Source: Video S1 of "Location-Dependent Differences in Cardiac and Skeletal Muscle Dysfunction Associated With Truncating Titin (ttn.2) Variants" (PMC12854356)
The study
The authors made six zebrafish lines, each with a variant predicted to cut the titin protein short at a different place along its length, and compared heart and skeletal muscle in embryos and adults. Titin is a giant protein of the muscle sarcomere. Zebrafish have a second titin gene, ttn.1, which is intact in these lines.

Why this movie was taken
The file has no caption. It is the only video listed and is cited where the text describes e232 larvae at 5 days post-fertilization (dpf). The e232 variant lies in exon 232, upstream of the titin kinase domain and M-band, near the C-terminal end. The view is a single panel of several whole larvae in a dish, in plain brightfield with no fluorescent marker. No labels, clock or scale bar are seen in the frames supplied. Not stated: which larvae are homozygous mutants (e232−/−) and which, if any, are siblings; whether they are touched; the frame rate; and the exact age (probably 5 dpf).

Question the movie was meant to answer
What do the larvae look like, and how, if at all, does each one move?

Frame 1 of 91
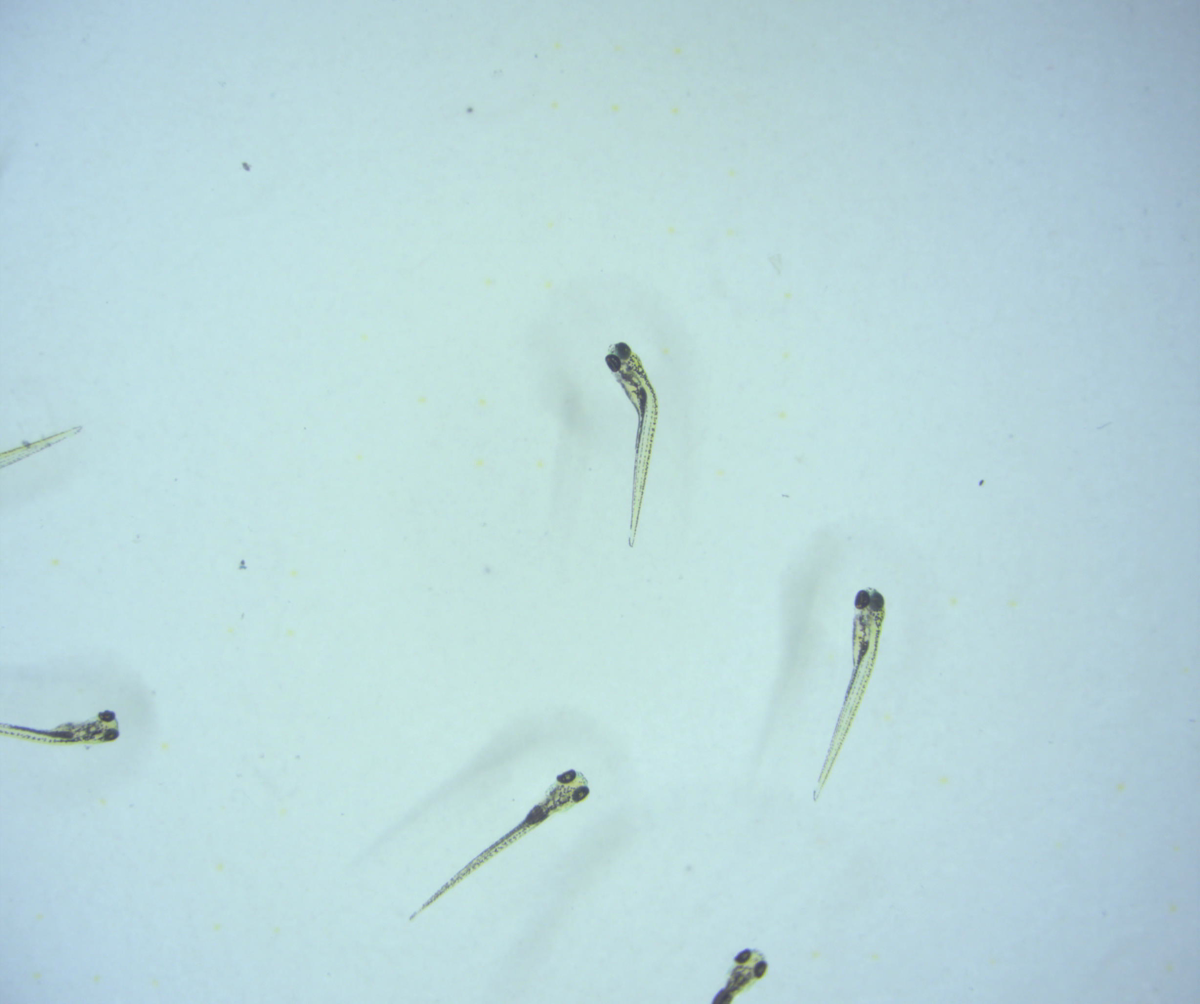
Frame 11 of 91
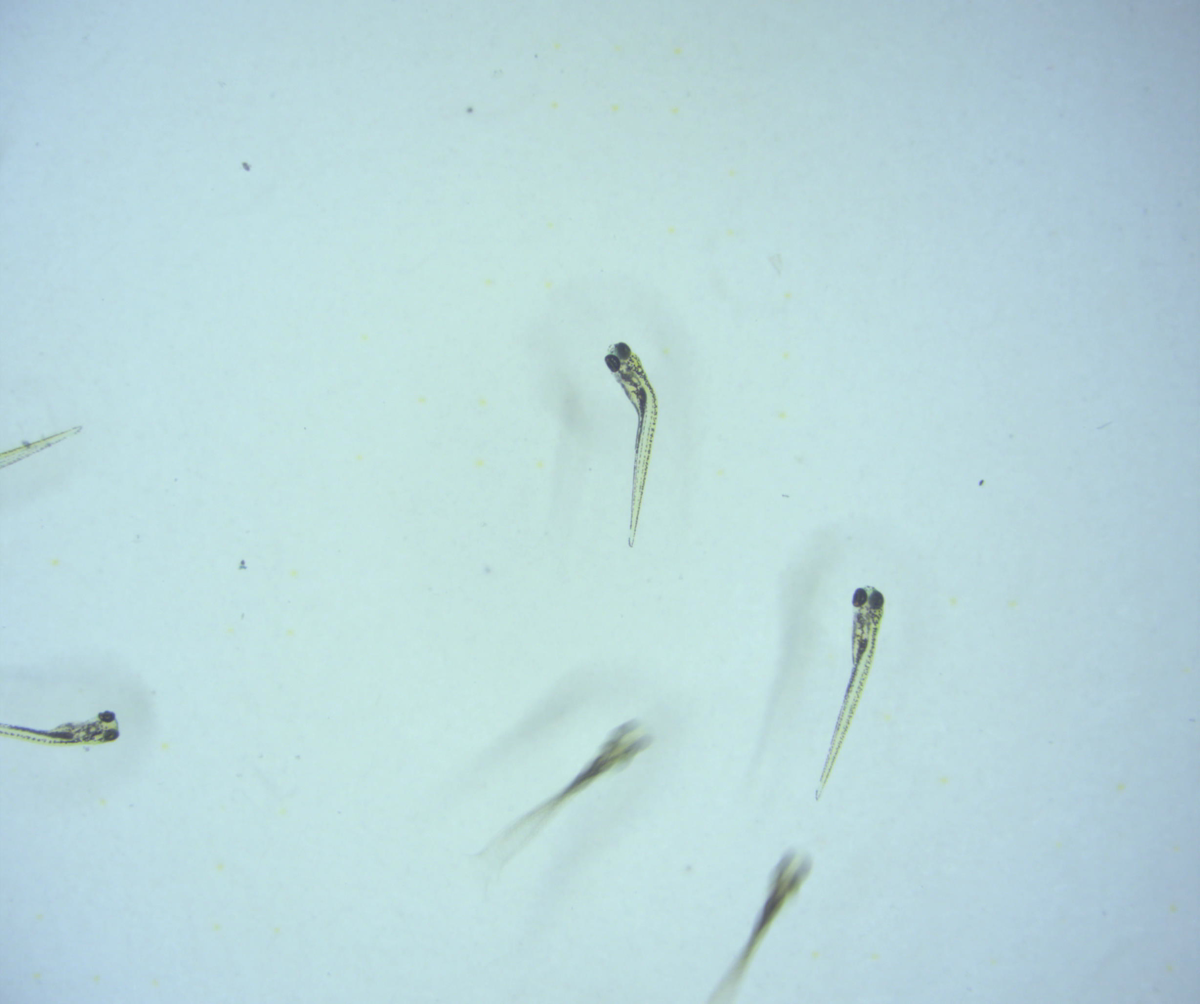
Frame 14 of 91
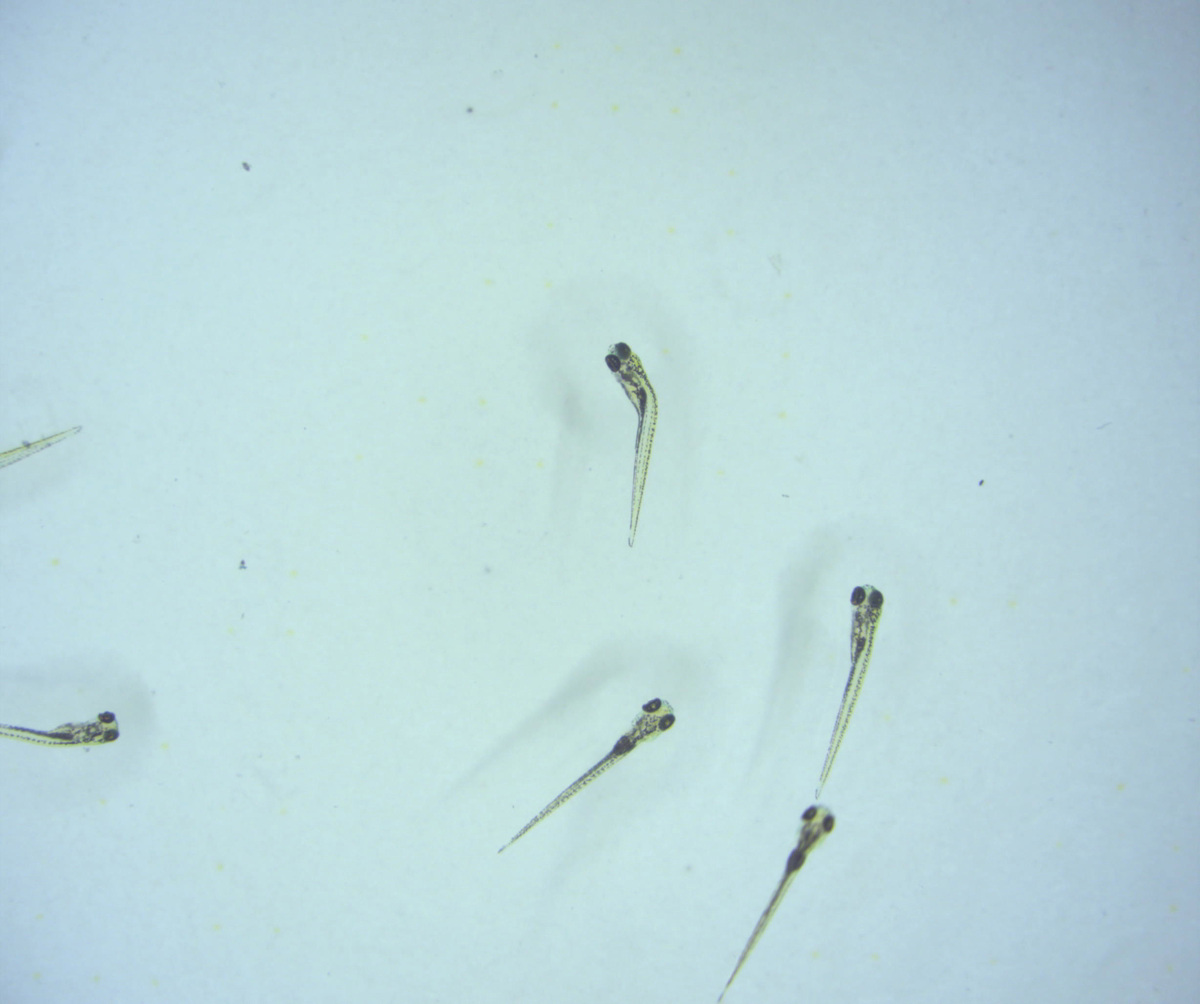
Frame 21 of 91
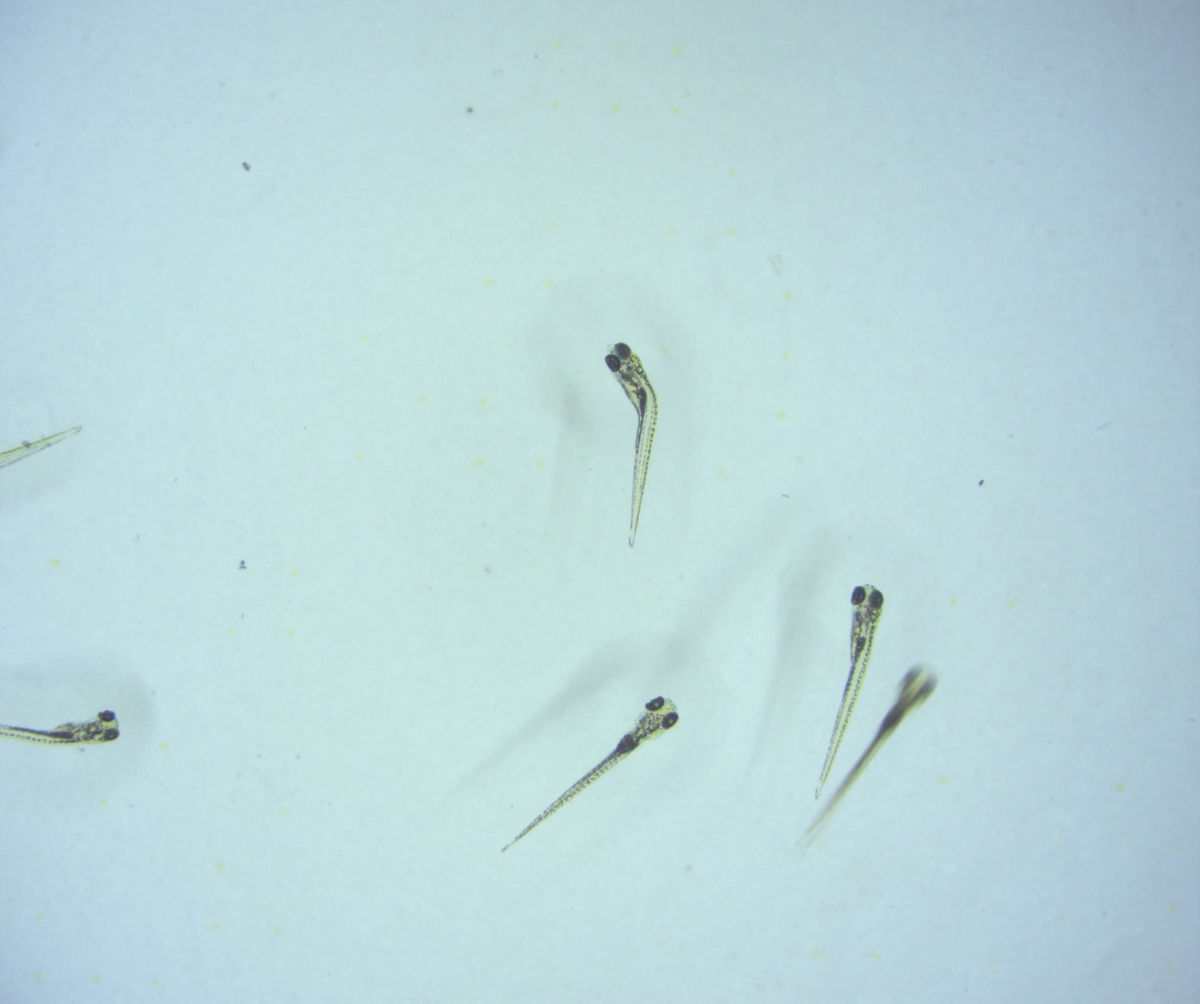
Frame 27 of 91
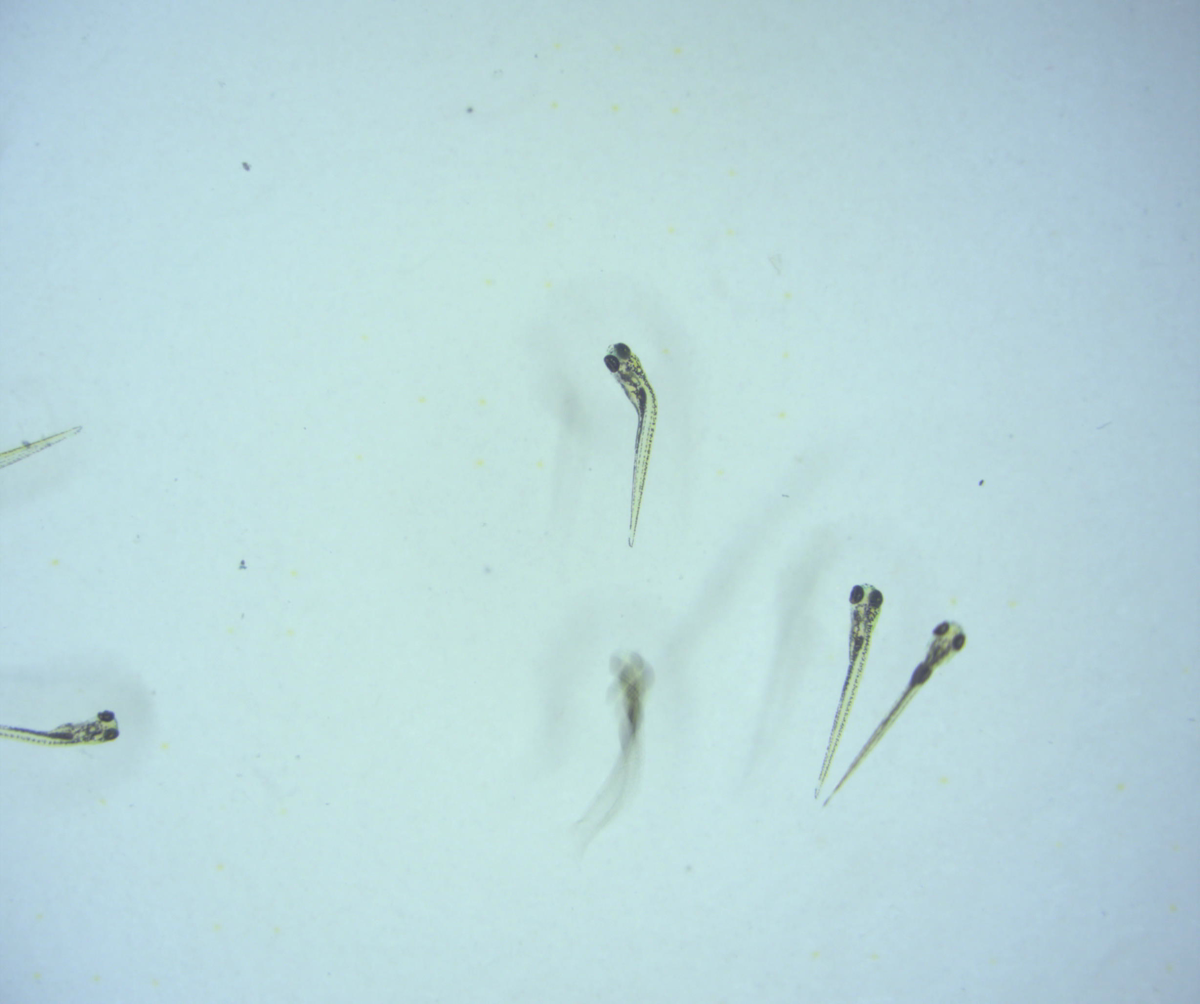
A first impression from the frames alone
Swimming ability, upright posture and a swim-bladder-like patch go together in the same larvae. Frames: each larva that swims strongly is upright and straight, with a rounded dark patch behind the head. The weak or still larvae are bent, rolled or curved, and the patch is not clear in them. The split looks two-class rather than graded. Established: larvae need to swim to the surface to fill the bladder. Inference: one primary muscle weakness could cause both failed inflation and rolling; alternatively, a primary bladder or balance defect could make normal muscle look weak. The movie cannot order cause and effect, and genotype is unstated.

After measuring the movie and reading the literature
Weak, bent titin-mutant larvae lack inflated swim bladders
In one dish, three of three darting fish larvae are upright with a plump dark patch where the air bladder sits, while three of three nearly motionless ones are tilted or curved with only a thinner dark streak there, matching a mutant-versus-sibling difference the paper itself reports.

What cannot be tested comes first: no larva's genotype is marked, no bladder is seen from the side, and no experiment separates bladder from muscle. The movie therefore shows a coincidence of traits, not a cause.

That coincidence holds in six of six scorable larvae. Two swimmers travel more than 1,000 pixels in bouts of up to 91-106 pixels per frame; three weak larvae never step more than 13, and two end within about 6 pixels of where they began. Fixed specks barely move, so this is not drift. The third swimmer is the thinnest case, tracked only for frames 86-91 over about 57 pixels. By eye, all three swimmers lie upright and all three weak larvae are tilted. Where measurable, swimmers are straight within 4 degrees, while the bent and rolled larvae carry angles of about 33 and 10 degrees, so the curvature is graded.

The patch needs rewording. Weak larvae do have a dark mark, but a thinner one: 8-12 pixels at its widest against 14-16 in swimmers, without overlap. Tilt changes the view, so this alone cannot prove an empty bladder. The paper's labelled side views show a plump bladder in the sibling and a flat streak under an arched trunk in the mutant, which makes mutant and sibling the likely identities here.

Weak is not paralysed. The rolled larva shifts posture before any neighbour arrives. The bent larva shifts in three of swimmer A's six bouts, those nearest its tail, and also makes a small step outside them; wake and weak tail beats cannot be told apart.

On order, the paper supplies what the movie cannot, though from other larvae: normal coiling at 24 hpf, slower tail movement at 48 hpf, disrupted fast-fibre sarcomeres by 3 dpf, then curvature and an unfilled bladder by 5 dpf. Heart function stays near wild type at 3 dpf. Larvae swim up to gulp air, so muscle failure leading to an unfilled bladder is the likeliest route, but it is inferred. A balance defect was not tested.

The finding is the authors' own: the sentence citing this video reports curvature and failed inflation. Titin-related failure to fill the bladder is also known in srpk3/ttn.1 fish, and gne knockouts combine deflation, curving and reduced movement. The text has no word for roll or balance, leaving only the tilt and this small tally as unstated, both expected. Interest is low.

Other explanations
(1) Primary bladder or balance defect makes normal muscle look weak: about 4%. Against: abnormal swimming at 48 hpf and fast-fibre disarray at 3 dpf. For: vestibular defects do cause poor inflation; balance is not tested in the paper (no match for roll, balance or otolith). (2) Titin loss hinders filling by another muscle route (gulping, gut) alongside weak swimming: about 15%. Untested; jaw, fin and eye movement persist. (3) Patch difference is only viewing angle and pigment: about 8%. For: weak larvae are tilted, and a dark streak remains. Against: with labelled genotypes both in side view, the sibling has a plump bladder and the mutant a flat streak. (4) Unwell or damaged siblings rather than mutants: about 5%; genotype is unmarked. (5) The bent larva's shifts are passive wake, not weak tail beats: about even. Dependence on A's distance to the tail suits either wake or touch/flow response; tail blur leans to active. Rivals 3-5 concern separate points, so the figures do not sum to 100.

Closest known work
Nearest: PMC12854356 (source, opened): same line, movie and traits; it does not state the tilt or tally larvae. PMC10937387 (opened, passages): srpk3-/-; ttn.1+/- zebrafish look normal at first but cannot fill the swim bladder; same link of titin myopathy to failed inflation, different genes. PMC9637792 (opened, passages): gne knockouts show deflated bladder, curved body, reduced movement and muscle disorganization; later (7-8 dpf), and deflation rather than failure to fill. PMC4720518 (opened, passages): ttna C-terminal truncations cause severe myopathy with impaired motility; no bladder link in passages read. PMC10281257 (opened, passages): surfacing fills the bladder; vestibular defects usually under-inflate; not muscle. PMC10849565 (opened, passages): larvae with shrunken bladders sink but still swim and climb; volume reduced, not absent. Left as new: only the tilt and the six-larva tally, both expected.

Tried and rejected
Stage drift: rejected, specks stable. Patch absent in weak larvae: rejected, a thin streak is present. Strictly motionless weak larvae: rejected. Darkness profile along the axis: confounded by tilt, not used. One rolled segmentation (frame 15) merged with swimmer B; its length and area discarded. Motion energy at the rolled trunk in frames 12-21: not used, B crosses the window. Distance of A to the bent larva's head: does not separate bouts with and without movement well (140, 143 and 237 px with; 153, 159 and 362 without).

